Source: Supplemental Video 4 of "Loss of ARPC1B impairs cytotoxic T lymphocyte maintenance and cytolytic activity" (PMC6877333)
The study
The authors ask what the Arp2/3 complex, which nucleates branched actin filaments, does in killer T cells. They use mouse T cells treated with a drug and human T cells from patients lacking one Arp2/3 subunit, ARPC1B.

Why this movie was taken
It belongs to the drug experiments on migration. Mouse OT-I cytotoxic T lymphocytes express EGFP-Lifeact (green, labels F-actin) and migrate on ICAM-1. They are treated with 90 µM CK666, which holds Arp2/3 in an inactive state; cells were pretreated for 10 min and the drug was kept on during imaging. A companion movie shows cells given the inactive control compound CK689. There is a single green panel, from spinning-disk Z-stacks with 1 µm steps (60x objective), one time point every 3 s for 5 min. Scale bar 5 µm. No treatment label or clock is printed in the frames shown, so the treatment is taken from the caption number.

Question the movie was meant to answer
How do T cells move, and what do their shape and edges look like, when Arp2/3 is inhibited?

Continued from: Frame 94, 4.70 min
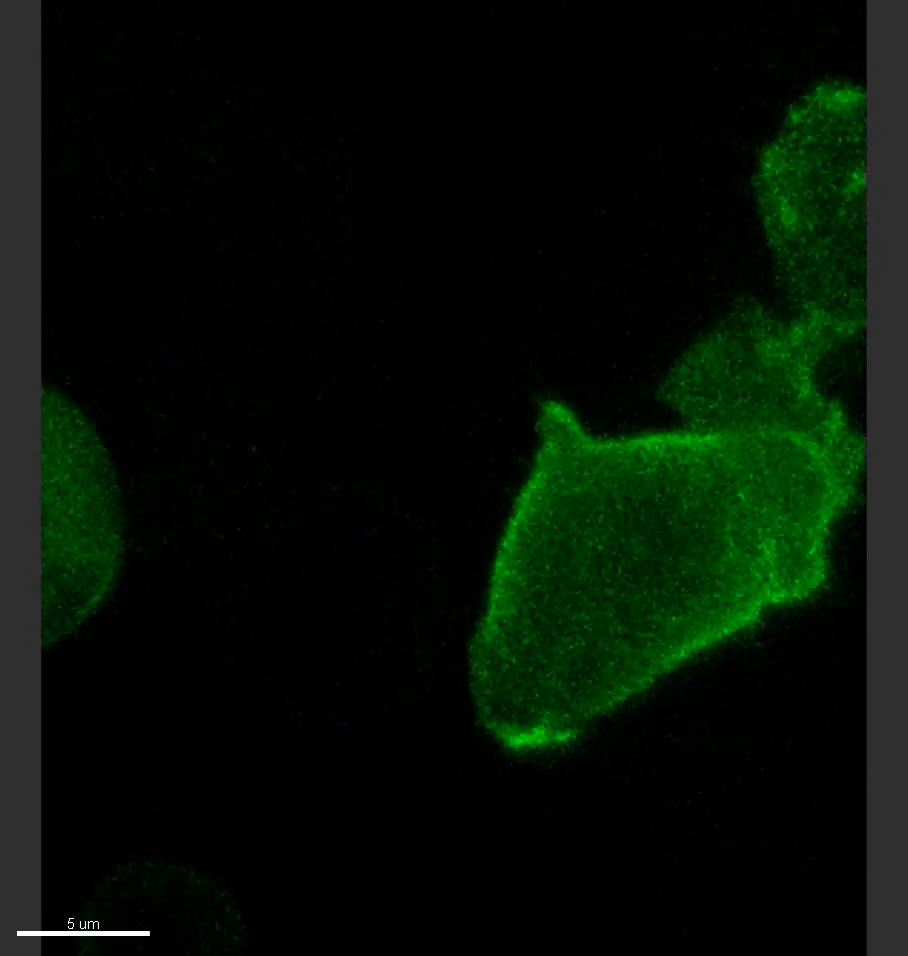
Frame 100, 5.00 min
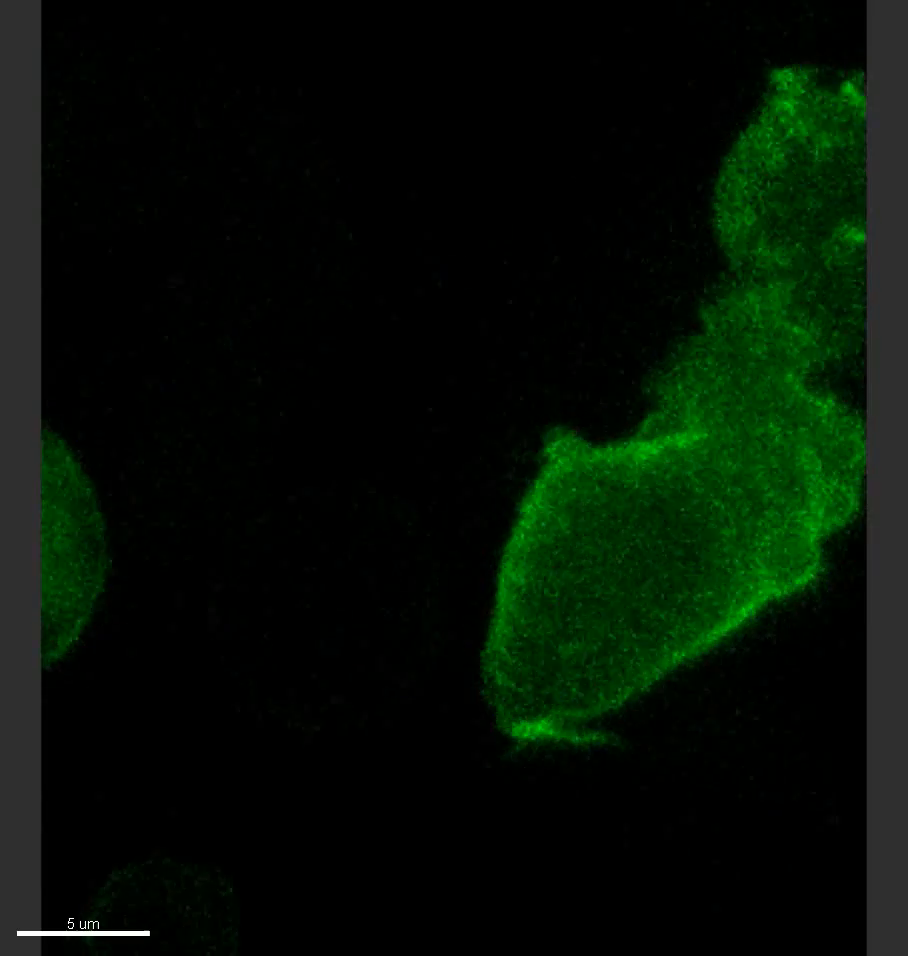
The lobed cell is turning its fan into the main leading edge. The Lifeact-rich rim that crossed the fan's base faded from the flank side from about 4.80 min, leaving only a short stretch by the old shoulder, while the fan brightened and its base widened by 1-1.5 µm. Dismantling that cortex probably lets the body flow forward, and the growing continuity strengthens the view that this cell owns the fan. The contact with the neighbour also broadened, so overlap remains possible.

The opposite finger shrank to a stub below 1 µm. The rear advanced only about 0.5 µm, and its folded F-actin band opened into a thin fibre extending nearly 2 µm beneath the body, perhaps unfolding as the cell edge pulled away. The round cell drifted farther out, never polarising.

Over five minutes this one CK666-treated cell kept moving, mixing spikes, bleb-like bulges and ragged sheets, while the round cell did not crawl. A mixture seen in one cell cannot by itself be assigned to Arp2/3 loss.

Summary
These T cells crawl by pushing the front out with growing actin, gripping ICAM-1 through LFA-1 and contracting the rear with myosin II. Arp2/3 normally supplies the branched actin of a broad lamellipodium. With CK666 present, one cell still moved: its rear advanced roughly 9 µm between 0.96 and 5.00 min, and its front turned toward one flank. At 0.00 min it had a blunt, spike-fringed lobe; by 0.96 min it had a wider front with long spikes and ragged webs. From 0.35 min onward, dim, smooth bulges repeatedly pushed past the F-actin edge, gained their own rim and lost the older inner arc (0.35-0.56, 2.12-2.27, 2.58-2.78, 3.64-3.84 and 4.04-4.34 min). This fits pressure-driven expansion followed by cortex rebuilding. The rear advanced steadily at first, stalled from about 3.2 to 3.9 min while a fibre was pinned there, and moved again when it let go. From about 4.1 min a thin fan grew, and by 5.00 min it was probably the main front, though it touched a neighbour. An elongated cell changed shape quickly and left the field, while a round cell never polarised.

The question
Under CK666, at least one cell kept its polarity and crawled, with its centre moving at about 3 µm/min (0.96-4.4 min). Its edges were irregular: spikes and small webs (0.00, 0.96 min), rounded bulges with delayed F-actin rims (0.40, 2.68, 3.74 min) and narrow fingers (4.04 min), with no stable, smooth lamellipodium. In the companion CK689 movie (Supplemental Video 3), the main cell covered about 8 µm/min of path and from about 2.3 to 3.2 min carried one smooth, broad crescent. That front was 2-3 times as Lifeact-rich as the cell centre, against 1.3-1.8 times here. So the contrast fits loss of the lamellipodium and slower movement. Arp3-depleted cytotoxic T cells also lose lamellipodia, bleb and slow from 5 to 2.3 µm/min in collagen [PMC7028084]. Limits remain: this is one main cell per condition, and the treatment is inferred from the caption. The CK689 movie also shows rounded knobs on a neighbour, a dim side protrusion whose rim brightens late, and trailing rear fibres, so those features alone do not mark Arp2/3 inhibition. Many tracks are needed.

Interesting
First, the main cell's bulges were kept rather than retracted, so blebbing may contribute to net advance. In Arp3-depleted cytotoxic T cells, blebs about 3 µm across expanded in about 19 s and retracted in about 32 s [PMC7028084]; adhesion to ICAM-1 might hold them here. I am fairly confident of the sequence, less so of the mechanism. Imaging a membrane marker with Lifeact, and inhibiting myosin II or ROCK, would test whether membrane detaches under pressure before actin returns.

Second, a fan about 5 µm long grew late despite the drug. It started at this cell's own edge with a gap to the neighbour until about 4.4 min, so I am fairly confident of its owner, but not of its nucleator. Residual Arp2/3 activity or formin-built filaments could support it, or cytoplasm filling between spikes, as when Arp3-deficient fibroblasts spread [PMC7882613]. Arp2/3-deficient T cells and formin inhibition would separate these.

Third, the rear stalled while its F-actin fibre was pinned and moved up as the fibre swung free at about 3.9 min. Persistent LFA-1 adhesion could have braked it; I am moderately confident that it was attached. The CK689 cell trailed longer fibres late in its movie while its body kept moving, so fibres are not drug-specific, but the stall might be. Imaging LFA-1 by TIRF, changing ICAM-1 density and comparing fibre lifetimes and rear speed across many cells would test it.

